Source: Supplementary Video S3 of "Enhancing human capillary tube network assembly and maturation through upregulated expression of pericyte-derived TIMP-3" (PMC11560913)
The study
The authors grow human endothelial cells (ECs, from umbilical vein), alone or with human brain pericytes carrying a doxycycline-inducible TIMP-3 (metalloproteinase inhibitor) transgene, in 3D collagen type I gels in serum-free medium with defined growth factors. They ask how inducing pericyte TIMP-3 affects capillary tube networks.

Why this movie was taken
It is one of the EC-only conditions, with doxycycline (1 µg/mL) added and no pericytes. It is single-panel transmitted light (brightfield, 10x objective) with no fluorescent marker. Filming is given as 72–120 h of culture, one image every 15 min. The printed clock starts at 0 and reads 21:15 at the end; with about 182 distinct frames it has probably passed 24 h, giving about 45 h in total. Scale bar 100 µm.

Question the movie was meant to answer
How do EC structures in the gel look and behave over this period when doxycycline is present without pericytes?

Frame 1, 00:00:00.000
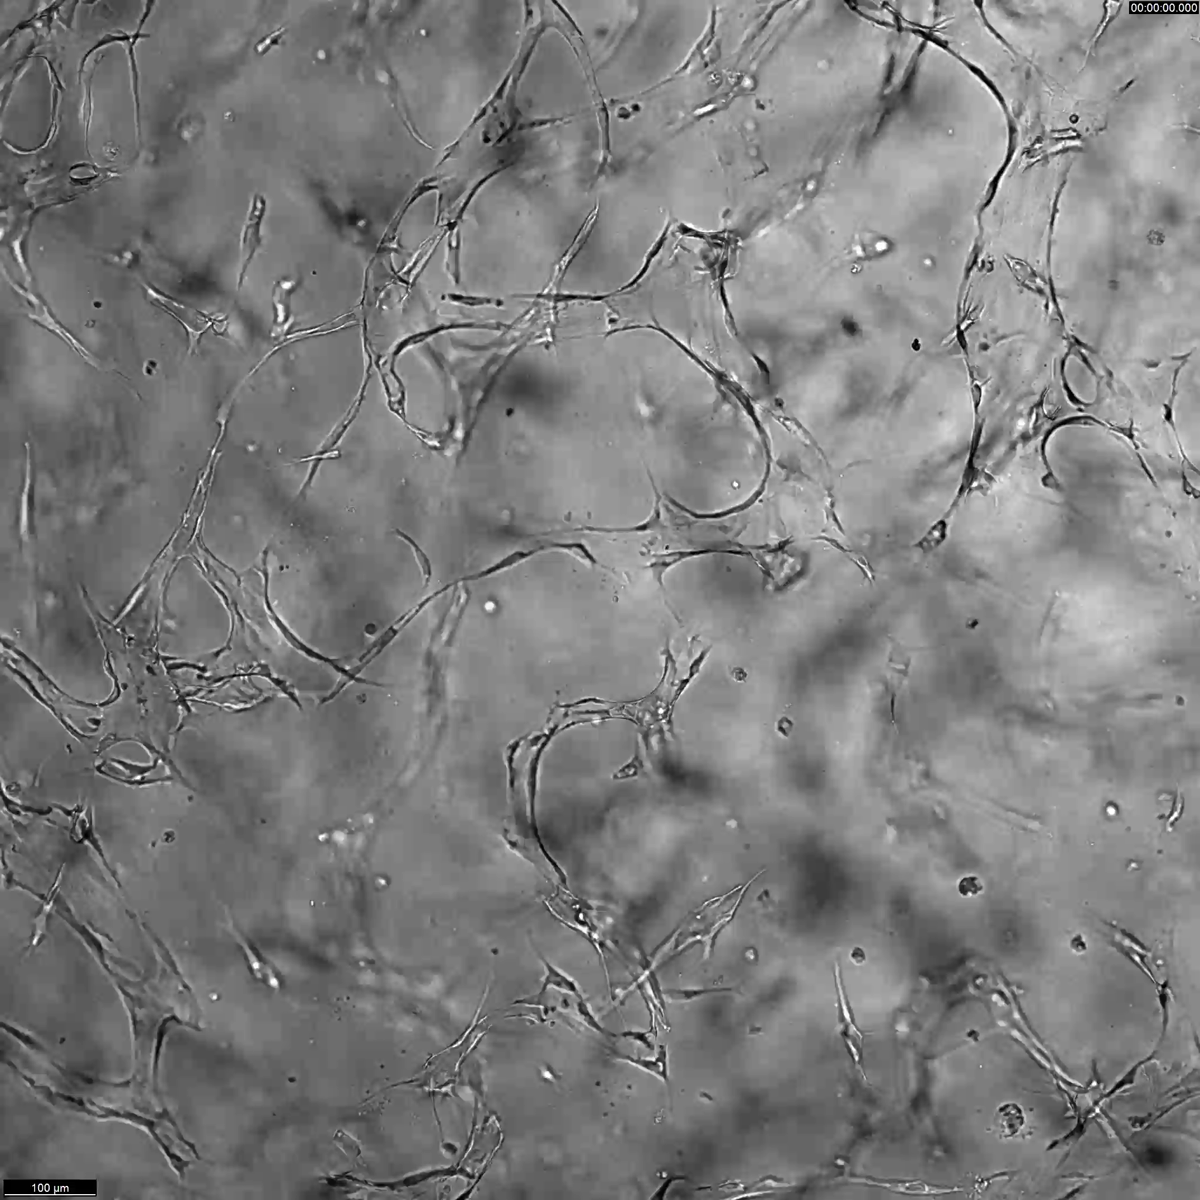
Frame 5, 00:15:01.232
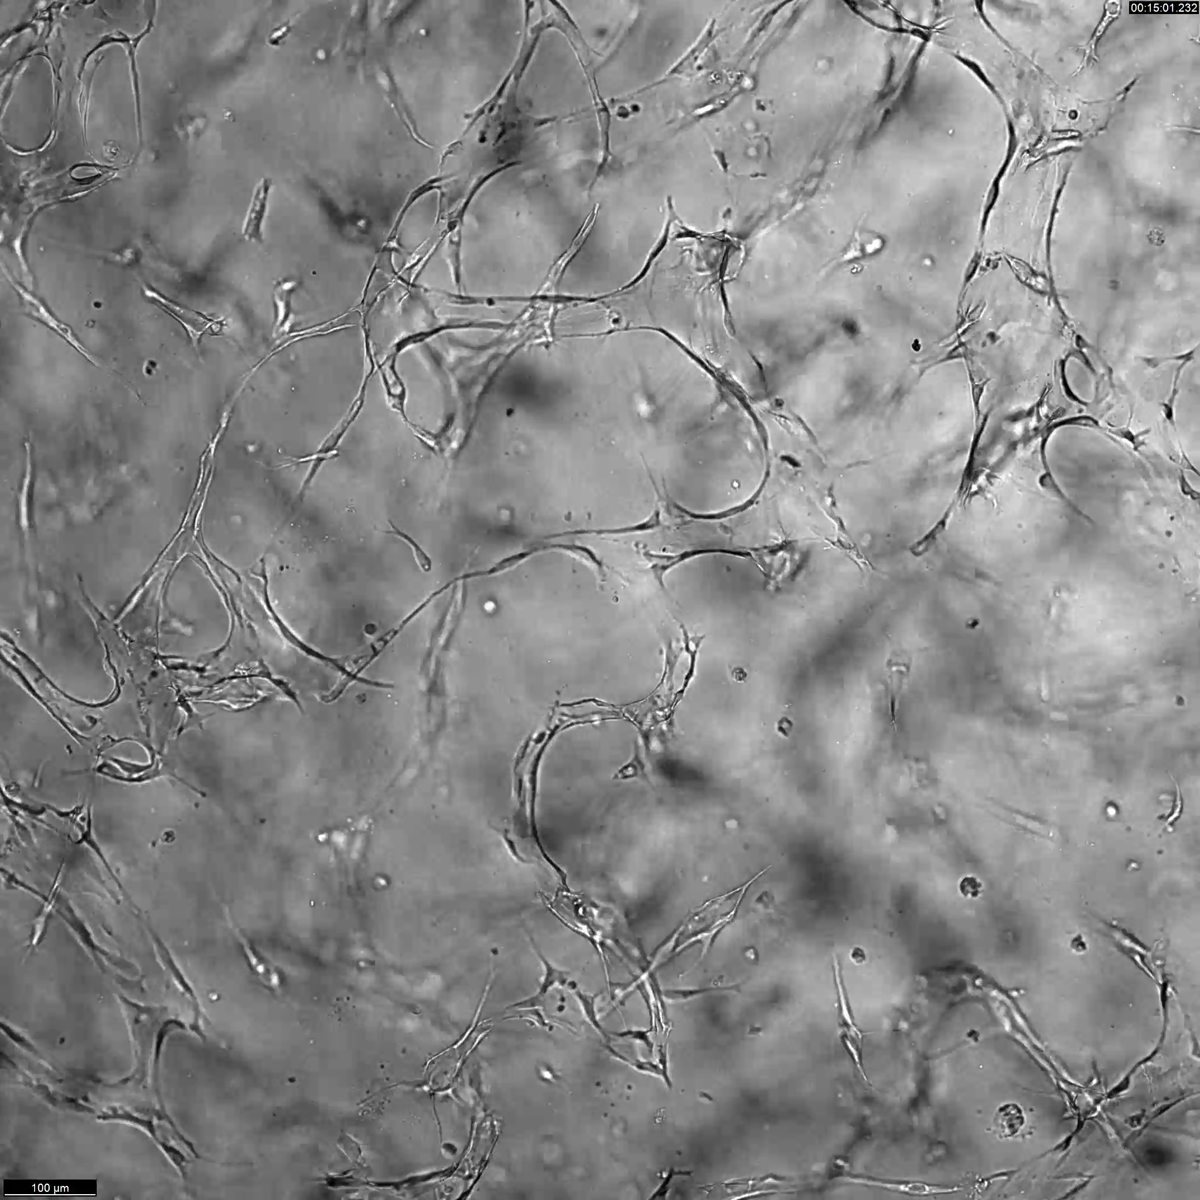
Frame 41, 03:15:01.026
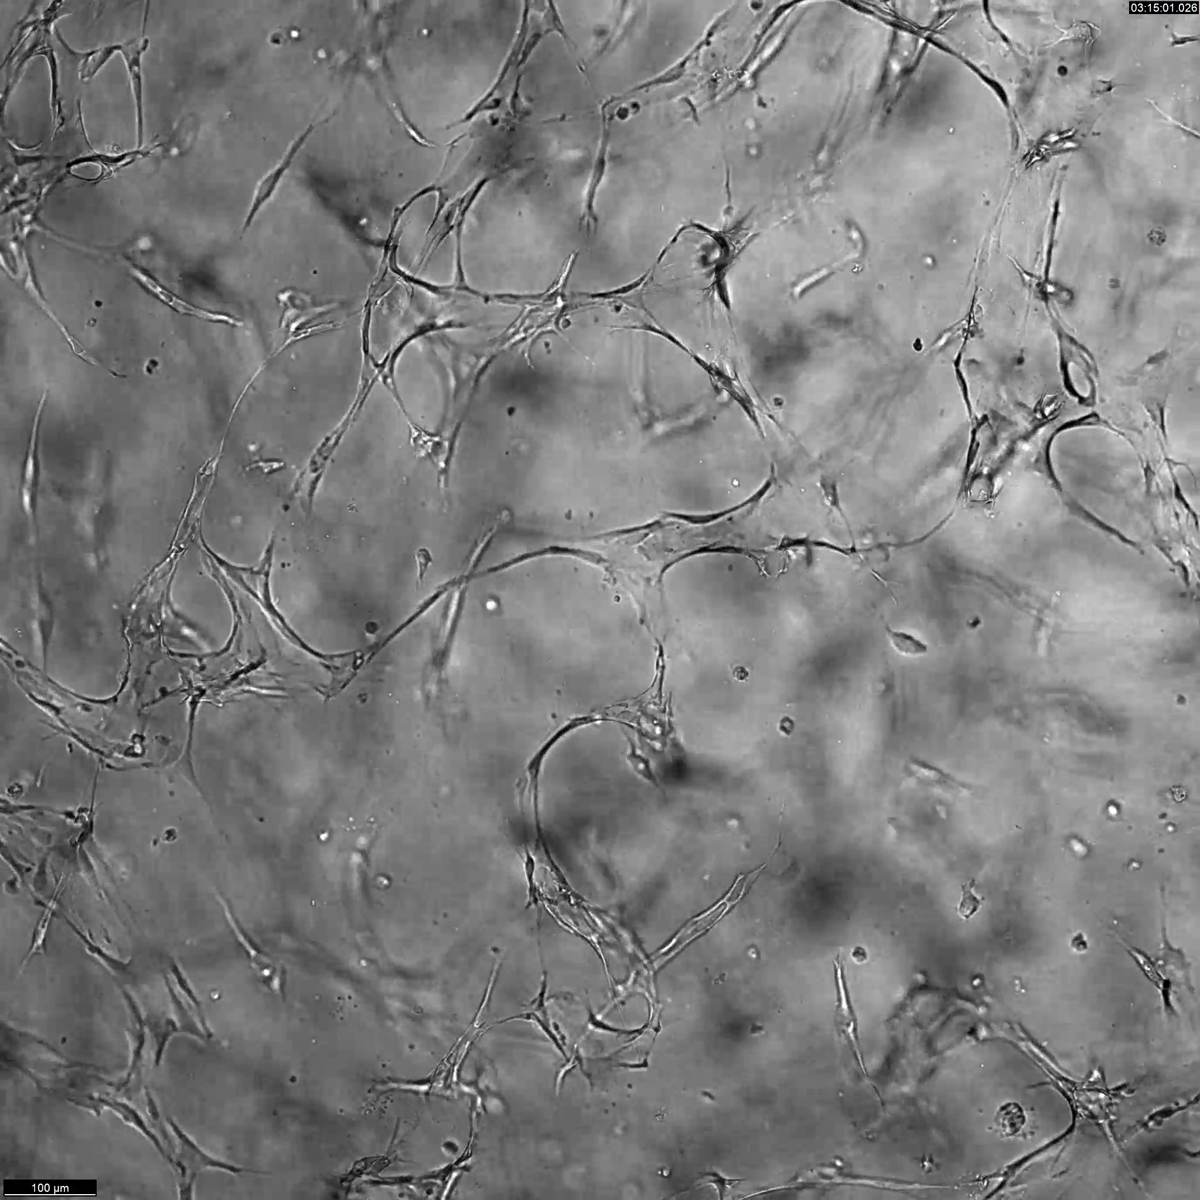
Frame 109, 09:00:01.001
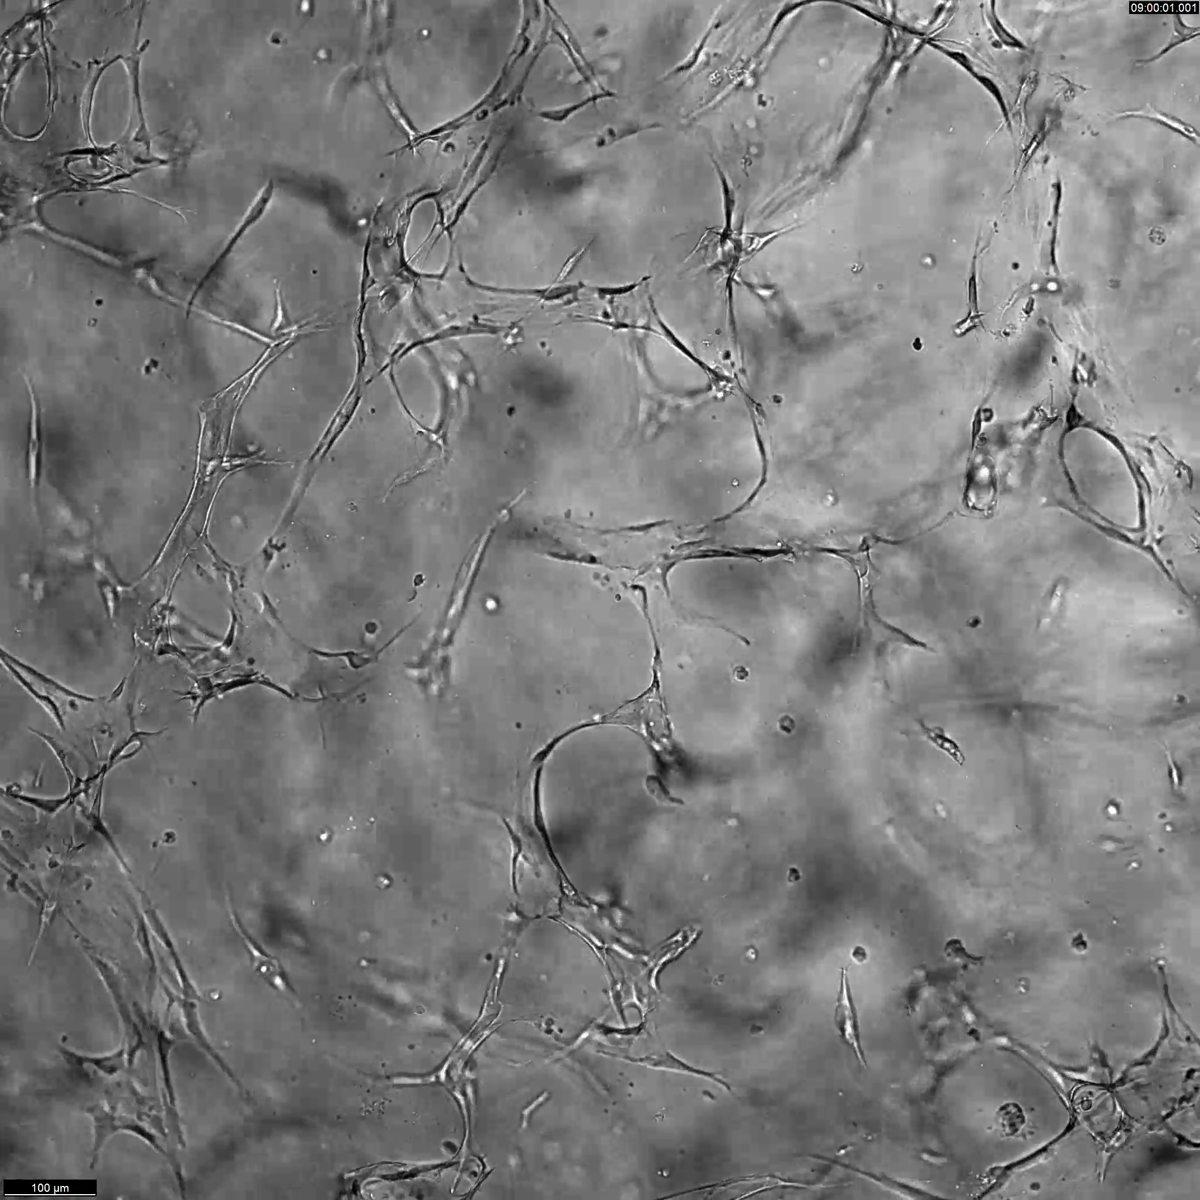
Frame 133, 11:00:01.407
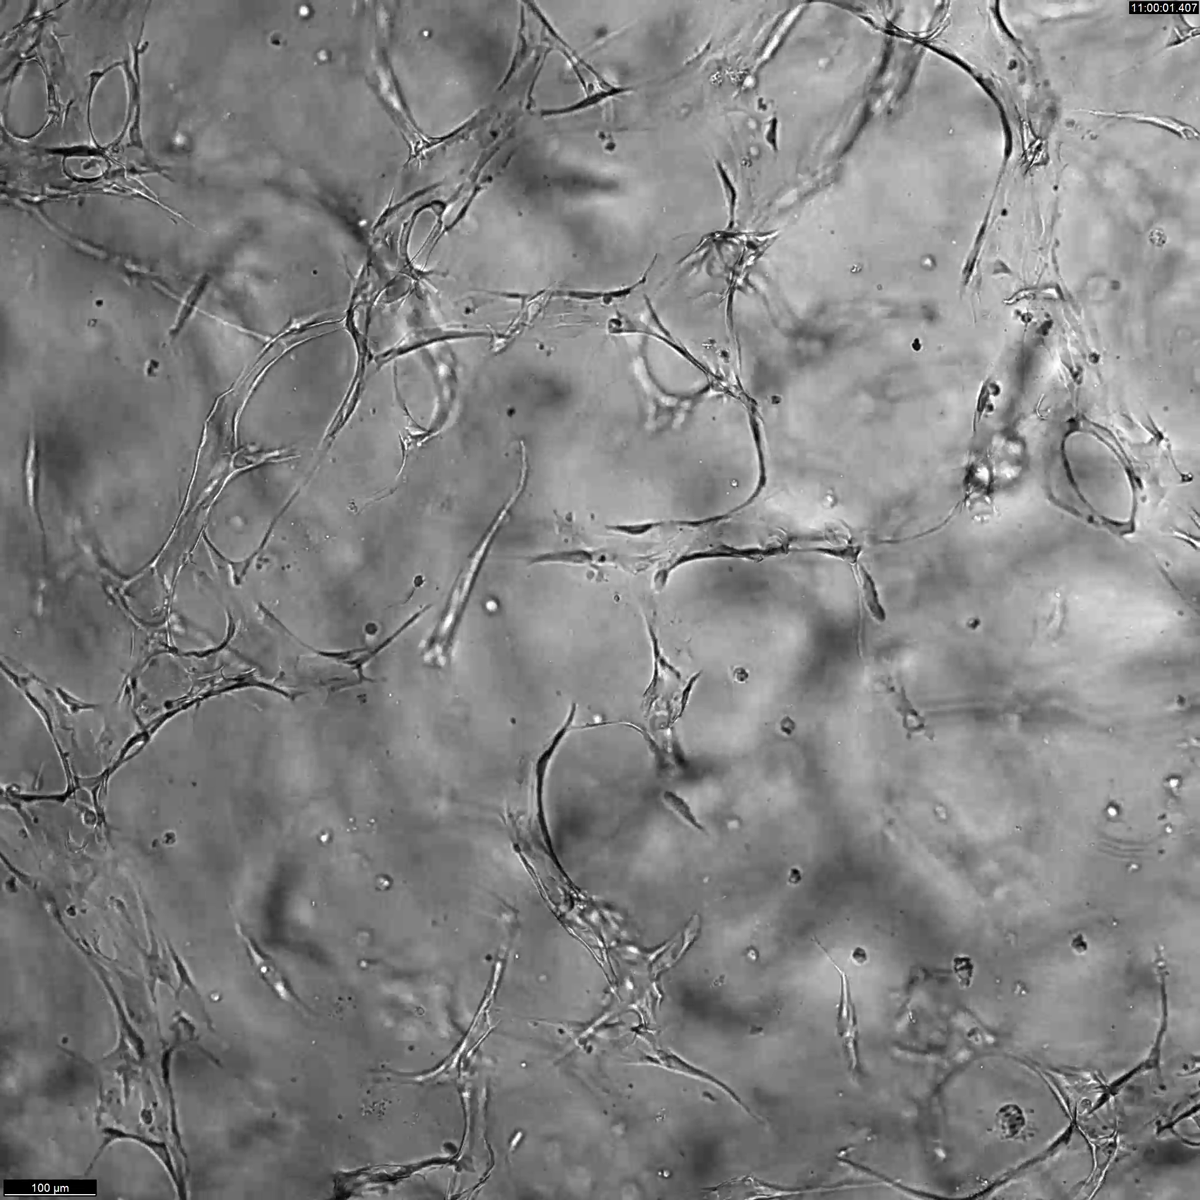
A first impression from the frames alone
A broken strand's route is rebuilt hours later and then reused through repeated breaks. Seen: at frame 1 a long strand runs down from the upper arch. It breaks up by about 9 h with beads near its path. By about 20-22 h a continuous wall again follows nearly the same line, and the notes record later breaks and repairs on it at about 31-33, 36-41 and 43.75-45 h. The new 'wide structure' therefore partly retraces a route already present at the start. Established knowledge: ECs leave proteolytic tunnels in collagen that cells can reuse. Inference: the matrix may hold a spatial memory that outlasts the cell link by around 10 h, so the network's layout would be more durable than its connections.

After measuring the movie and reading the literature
Broken tube wall closes near its old line
In a gel of human blood-vessel cells, the side wall of one wide tube-like space lost its middle for about ten hours and was then bridged again about 9 micrometres from its old line, but cells remained at the lower end and had regrown along the upper part hours earlier, so a memory held in the gel itself is untested.

What cannot be tested comes first: no collagen, depth or cell-label data exist here, and no inhibitor was added, so a memory held in the matrix is untested.

Endothelial cells in collagen open wide, cell-lined spaces. The far-right "strand" is best seen as the left border of such a space: a second border lies to its right in the first frame, and source Fig. 2 shows broad EC-only tubes with the same dark borders. The structure is therefore not wholly new at 20 h.

The break is real in this one wall. The dark line in its middle falls from 0.96 of rows at 0 h, unevenly, to 0.04-0.17 at 10.5-18 h, and returns to 0.96 at 21 h. Drift and splicing do not explain it. Further gaps are seen by eye later. A second wall in the same movie opens and closes on a similar line; another candidate was not a clean repair.

Cells were not gone from the route. A lower stump is visible in the gap frames. The upper part was itself largely lost at 3-9 h but was back by about 12 h, and its tip then advanced to close the gap. The new segment lies 8.5 um from the old line, and the wall ends 24-31 um away. A straight chord fits as well as the old line, 8.5 against 9.4 um, in a test that favours the chord; the outward bow is mostly kept.

Is reuse commoner than chance? The answer is mixed. Shifted-map tests show no excess in 5 of 7 windows, including those matching this break, and an excess in two late ones. Matched for distance to the remaining network, vacated sites are refilled 3.0-6.3 times more often than others in 5 of 5 movies, pericyte co-culture included, but only 3-7% are refilled, there is no excess beyond 60 px in two movies, and the scan does not list this wall. It cannot separate rebuilding from refocusing or wobble, and no event in the four other movies was checked by eye.

Re-lining of a persisting tube border from its ends is my explanation, about 60% likely. Refocusing (25%) and plain reconnection (10%) remain.

The source passages read describe wide, unstable EC-only tubes but no repair; Figs 1, 4-6 and both supplementary images were not opened. The nearest paper opened found that, in rat cornea, empty sleeves were not reused after 30 days while vessels that kept cells recovered. What is left as new is small: an hours-scale case in a gel.

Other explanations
Refocusing, about 25%: the wall, or a cell on it, left the focal plane and returned. For: an unattached mid-gap segment at frame 238 and blurred bodies nearby. Against: adjacent specks and both tips stay sharp and the upper tip visibly advances. No z-stack, so it cannot be excluded.
Reconnection of two ends without route information, about 10%: the chord fits as well as the old line (test biased towards the chord). Against: the outward bow is largely kept, and reuse exceeds the distance-matched rate, a match that ignores stump direction.
Acellular matrix memory as the sole cause, about 5%: nothing isolates it from surviving cells.
Stage drift or spliced frames: rejected.

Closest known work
PMC6863948 (opened, passages): nearest. Rat cornea: after 30 days of regression, empty basement membrane sleeves were sealed and NOT reused, while partly regressed vessels that kept cells recovered; it cites Mancuso and colleagues for reuse of empty sleeves after 7 days. Same: recovery along an old route, favoured where cells persist. Different: perfused vessels in vivo, basement membrane, days. Left as new: an hours-scale break and re-bridging of a tube border in a collagen gel, in 1 measured wall and 1 seen by eye.
PMC11560913 (source; passages and two figures opened): same movie; no repair reported in what was read.
PMC3655287 (abstract only): disconnected EC segments in regression and regrowth, rat mesentery.
PMC9441561 (abstract only): same culture type, MT1-MMP-dependent tubes. Collagen guidance tunnels from this field are established knowledge; the original paper was not retrieved.

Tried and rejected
Needed but impossible here: collagen imaging, z-stack, cell labels, MT1-MMP inhibition.
Shifted-map reuse tests. A check: 4 of 5 windows no excess (p 0.32-0.997), 1 excess (p=0 of 300). A check, whole field: 5 of 7 windows no excess (p 0.45-1.00; one was below null, 0.018 vs 0.049), 2 late windows in excess (0.089 vs 0.039; 0.125 vs 0.042). Without the far-right structure the early windows still show none (0.017 vs 0.025; 0.027 vs 0.038). The windows matching this wall's break are among those without excess.
Corridor alone: former sites 0.172 vs 0.158 elsewhere at 20.5-24 h, 0.491 vs 0.235 at 25-28 h; its null failed (NaN), so no p.
Lagged scan: S3 0.039 vs 0.020, above null in 12 of 15 steps; proximity to the network not controlled.
Distance-matched scan: refilled fraction only 3.4% (S3), 4.8, 2.9, 3.5 and 6.5% (S1, S2, S4, S7); beyond 60 px no excess in S3 (0.002 vs 0.003) or S2 (0.000 vs 0.001). Its event list finds the second wall (264,599) but not the wall under study, so it is only a partial positive control. Pixels are not independent.
Patch (627,1002): unstable side loop beside a persistent tube, not a clean repair.
Temporal medians: no clear left-hand tunnel edge in the gap at 12-19 h; weak, as brightfield may not show one.
Three-landmark drift correction dropped. The traced path during the gap jumps to other structures and was not used.

